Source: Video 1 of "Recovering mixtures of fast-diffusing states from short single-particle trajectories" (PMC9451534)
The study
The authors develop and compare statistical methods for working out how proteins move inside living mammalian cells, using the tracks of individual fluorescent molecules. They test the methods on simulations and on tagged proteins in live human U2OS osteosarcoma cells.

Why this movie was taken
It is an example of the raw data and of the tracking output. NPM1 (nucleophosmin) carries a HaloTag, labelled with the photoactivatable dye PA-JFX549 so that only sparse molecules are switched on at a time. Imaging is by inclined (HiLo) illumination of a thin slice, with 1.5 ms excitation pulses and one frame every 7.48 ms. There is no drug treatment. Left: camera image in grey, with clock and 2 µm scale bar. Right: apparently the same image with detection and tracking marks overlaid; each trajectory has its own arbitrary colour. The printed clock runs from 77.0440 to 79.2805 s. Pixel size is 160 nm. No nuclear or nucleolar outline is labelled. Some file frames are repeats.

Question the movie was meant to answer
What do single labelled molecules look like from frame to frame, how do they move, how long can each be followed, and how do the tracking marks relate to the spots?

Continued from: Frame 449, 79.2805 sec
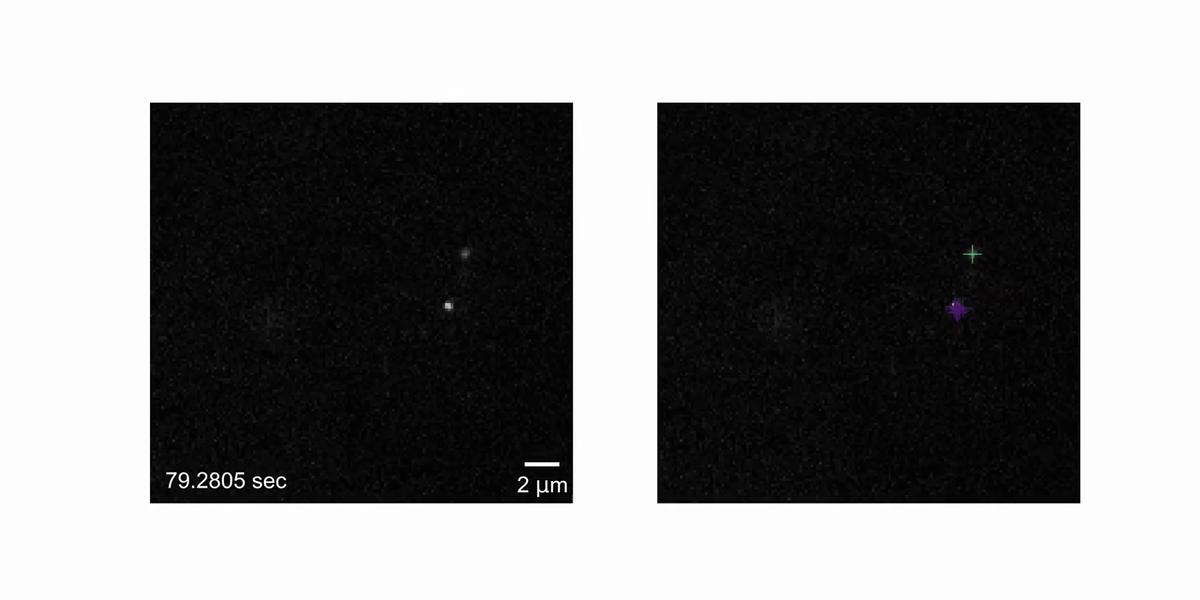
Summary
NPM1 is a nucleolar protein, pentameric in vitro and substantially oligomeric in cells [PMC5827731, PMC5838202]. Other work shows that it binds rRNA and arginine-rich proteins in the nucleolus [PMC4786410] and that a soluble nucleoplasmic pool exists, part of it also rRNA-bound [PMC5838202], so its molecules should mix slow, interacting states with freer diffusion. Only a few dye-bearing subunits emit at once, and the visible set turns over within tens of milliseconds through activation, dye loss and axial movement.

Several molecules barely moved. One held its site for about 170 ms with only 0.02 µm scatter (77.583–77.755 s), another for about 130 ms (77.081–77.209 s), a third for about 75 ms through apparent blinks (to 79.146 s), and a blurred one for about 100 ms (79.161–79.258 s). By contrast, one NPM1 travelled nearly 2 µm in about 60 ms (77.867–77.927 s), then stayed within about 0.6 µm until 77.994 s although its steps stayed equally long, near 0.3 µm per 7.48 ms. Others crossed focus within tens of milliseconds, such as one at 78.585–78.607 s. Large RNA-protein assemblies probably hold the slow molecules, but no outline places any of them in a nucleolus. The movie shows no clear population-wide change over its 2.2 s.

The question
The movie answers clearly what single NPM1 molecules look like, and partly how they move and for how long. In focus they are compact spots (77.0440, 79.2805 s); out of focus they become diffuse glows, often untracked (78.5998 s). Motion ranges from nearly still to about half a micrometre per 7.48 ms (77.9266 s), with many tracks undecided. Most molecules are followed for one to several frames and a few for roughly 100 ms or more, which favours slow ones. Marks accumulate each track's past localizations, but identities can break at one site (77.717 s) or join different molecules: probably at 78.181–78.188 s, where light lies at both ends of a 1.2 µm link at once, and at 79.191–79.198 s. Track length is therefore not binding time.

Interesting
1. One NPM1 hardly moves for 30 ms, then covers about 1.4 µm in 60 ms (77.425–77.515 s), as if released from a slow partner. Confidence is low, because it is one short track picked after the fact. The fast NPM1 that turns local after 77.927 s does not show the reverse, since its steps do not shorten. Image with a nucleolar marker, and ask whether changes in step size cluster at its boundary more often than simulated diffusion predicts.

2. Some NPM1 seems laterally restrained while out of focus or changing focus (78.390–78.525 s; 79.161–79.258 s). It may move within a crowded or mobile assembly instead of sitting on a rigid anchor. Confidence is low, since successive molecules could mimic this and a similar case (78.637–78.682 s) later drifted 0.7 µm. Track in 3D, with fixed cells as a control.

3. Still molecules reappear within about a pixel after a gap (77.717 s; 79.086–79.101 s). Blinking on a large assembly is likely, with moderate confidence; dye stuck to a fixed surface is the alternative. Compare cells lacking HaloTag, HaloTag alone, and NPM1 mutants defective in oligomerization or RNA binding; fewer long dwells in the mutants would support real attachment.

